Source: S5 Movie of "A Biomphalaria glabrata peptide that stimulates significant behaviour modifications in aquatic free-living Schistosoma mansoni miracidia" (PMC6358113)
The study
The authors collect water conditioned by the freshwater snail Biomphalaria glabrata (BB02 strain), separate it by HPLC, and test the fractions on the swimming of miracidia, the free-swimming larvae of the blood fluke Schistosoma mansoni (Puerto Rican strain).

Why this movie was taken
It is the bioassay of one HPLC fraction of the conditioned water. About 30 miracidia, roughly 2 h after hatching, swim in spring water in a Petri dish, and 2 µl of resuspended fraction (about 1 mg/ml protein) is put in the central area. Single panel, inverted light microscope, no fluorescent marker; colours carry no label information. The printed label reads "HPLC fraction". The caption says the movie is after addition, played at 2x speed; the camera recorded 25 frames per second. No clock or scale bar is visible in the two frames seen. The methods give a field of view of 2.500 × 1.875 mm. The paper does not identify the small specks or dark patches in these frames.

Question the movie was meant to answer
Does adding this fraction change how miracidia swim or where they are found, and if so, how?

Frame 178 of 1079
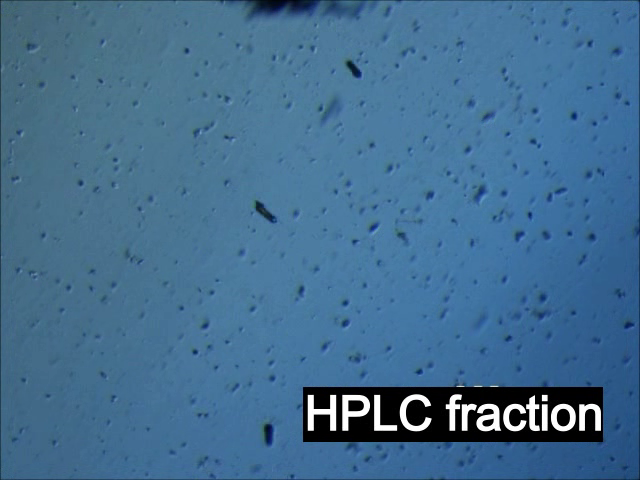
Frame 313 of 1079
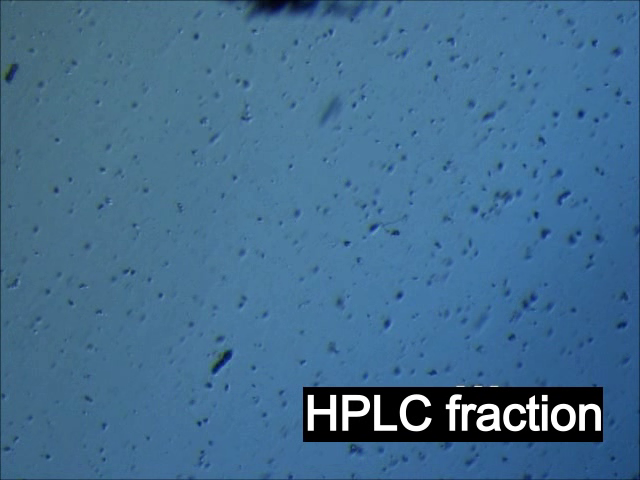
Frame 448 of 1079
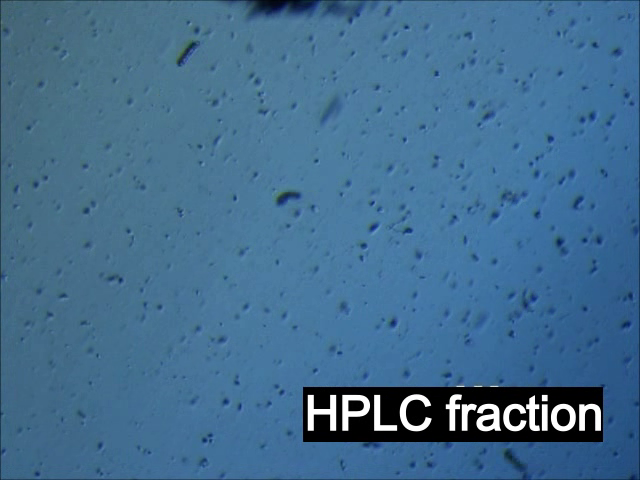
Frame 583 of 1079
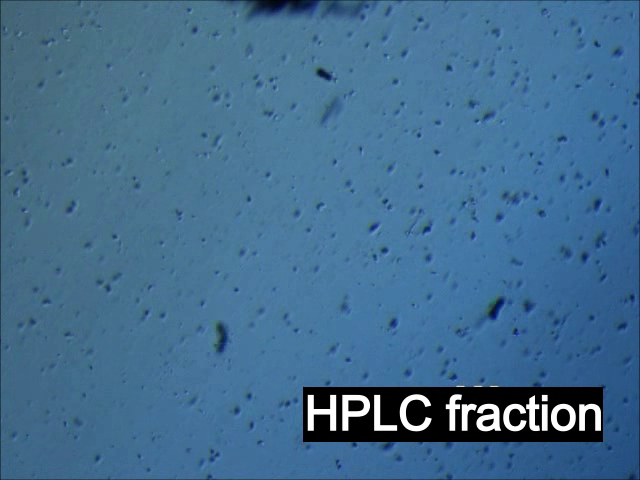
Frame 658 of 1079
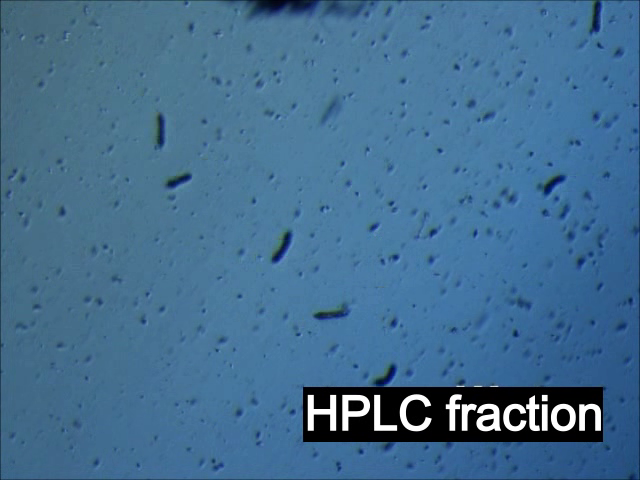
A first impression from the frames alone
Longer residence alone might explain the gathering, without more larvae being drawn in. Inference from numbers in the notes: about 30 larvae at about 2.2 mm/s, spread evenly in a pool 16-20 mm across, should enter this 2.5 x 1.9 mm field roughly 0.7 times per second and cross it in roughly 0.8 s, giving about half a larva in view. Seen: about three larvae on average, many turning back inside the field, and a peak of eight. An average of three needs about a five- to six-fold longer stay at an unchanged entry rate. This would make the response trapping by turning and not attraction from a distance. The peak of eight may be a chance burst or may need extra re-entry.

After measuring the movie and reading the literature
Fluke larvae gather mainly by staying and returning
In one movie, fluke larvae crowd where a snail-water fraction was added mainly because they stay longer and soon come back, but the counts also suggest somewhat more new arrivals than chance, so the idea that no extra larvae are drawn in is not shown.

Do miracidia gather at the snail-water fraction because more arrive, or because those that arrive do not leave? The first reader proposed the second alone. The decisive tests, entries before addition and in buffer, could not be run: this movie has almost no before-period and no buffer movie is supplied. On the test that could be run, an unchanged arrival rate is not supported.

In one movie, the field held 2.98 larvae on average, rising from 1.8 to 4.2 by quarter, peak 8-9. Mean speed was 1.37 mm/s, so a straight crossing takes about 1.2 s. Forty-six of 64 tracks start at an edge, with a stay of 3.2 s per entry: 2.6-fold longer, not five- to six-fold. Removing quick nearby returns leaves 33 entries (2 s, 150 px) or 23 (3 s, 250 px), and 17-44 over all rules. Simulated unresponsive larvae under the same rules give 17-25 and 15-20 for pools of 8-10 mm radius. New arrivals therefore run at about 1.15-1.9 times chance. At 9 mm, the 5.5-fold crowding splits into about 1.4-1.65-fold more arrivals and about 3.4-4.1-fold more larva-time per arrival. Staying and returning is the larger part. The pool radius is assumed; the Methods give only a central placement in a 100 mm dish.

Turning back at a cue edge of about 1.0-1.2 mm reproduces count, raw entries and stay, but gives too few non-return entries and too long a stay in an inner window (1.3-1.5 s against 0.95 s). Distant steering strong enough for the count gives too many entries and too short a stay; a mixture was not simulated. Unbiased turning alone gathers nothing. That the same larvae return, and why, is inferred: they are not identified off-screen. Broken tracks, eight single-frame clips, the caption box and an unverified frame rate limit all entry counts.

Crowding also appears in S2, S6 and briefly S8, but none of the 5 opened movies gives a clean split. S2 suggests more entries after addition (2 to 15, on poor tracks), against the reader's version.

The paper scored time in the field and accumulation per minute (Fig 3F, about 26 to 97, P = 0.0787) and labelled a turning-back track. A sister paper scores entries and stay (PMC6744689), and PMC12704881 shows extra turning on leaving a cue. The mechanism is known. What remains is a caution, from one movie, that a per-minute score may count returning larvae more than once.

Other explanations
1. Retention with arrivals exactly at chance, the reader's version (about 25%). For: at 8 mm the 3 s rule gives 23 against 20 (15-26). Against: 33 exceeds the chance range at every pool size by the 2 s rule; raw entries rise 8, 10, 17, 11 by quarter.
2. Attraction from a distance as the main cause (about 15%). For: entries above chance; at range 3 mm, pool 8 mm, it matches raw 48 (observed 46) and non-return 37 and 28 (33 and 23). Against: that same run gives count 1.64 and stay 1.65 s. Runs reaching a count of 2.5-3.1 give raw 76-90, or 77 at 10 mm, and stay 1.6-1.8 s. Few settings tried; attraction combined with turn-back was not simulated.
3. Uneven starting density, pipette flow or chance burst (about 10%). For: larvae are placed centrally, there is no baseline, and this is one movie. Against: the longer stay.
4. Unbiased turning, with or without slowing, alone (under 5%). Against: median count 0.45-0.83.

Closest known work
Nearest: PMC12704881 (opened, passages): S. mansoni miracidia accumulate at the edge of a snail cue by turning more on leaving it, supporting an older 'boundary reaction'. The mechanism is theirs and is better shown there. PMC6744689 (opened, passages): same assay; scores both number entering the FOV and duration of stay, both raised for susceptible-snail water; says naive SCW raised the number about 4-fold. It treats the two as separate read-outs but, in the passages read, does not remove returns. PMC7369018 (opened): preference for host water, no entry or stay budget. PMC6547659, PMC9672306 (not opened, abstracts): invariance of mean path or residence in random walks. Left as new: only a rough split, in one movie, of the crowding into returns, stay and new arrivals.

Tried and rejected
Speed 2.2 mm/s and five- to six-fold stay (measured 1.37 mm/s, about 2.6-fold). Unbiased turning as sufficient cause. My earlier comparison of non-return entries with Fig 3F before (26/min): not like for like, because the paper's value includes returns; replaced by the same rule applied to simulated larvae. My earlier statement that inner windows do not discriminate: too kind, since the observed 0.95 s is shorter than the favoured small-zone runs. S2 and S8 entry tests: unreliable, but S2 points to more entries. Count series for S3 and S6 contain pipette or dish-move spikes and serve for direction only.

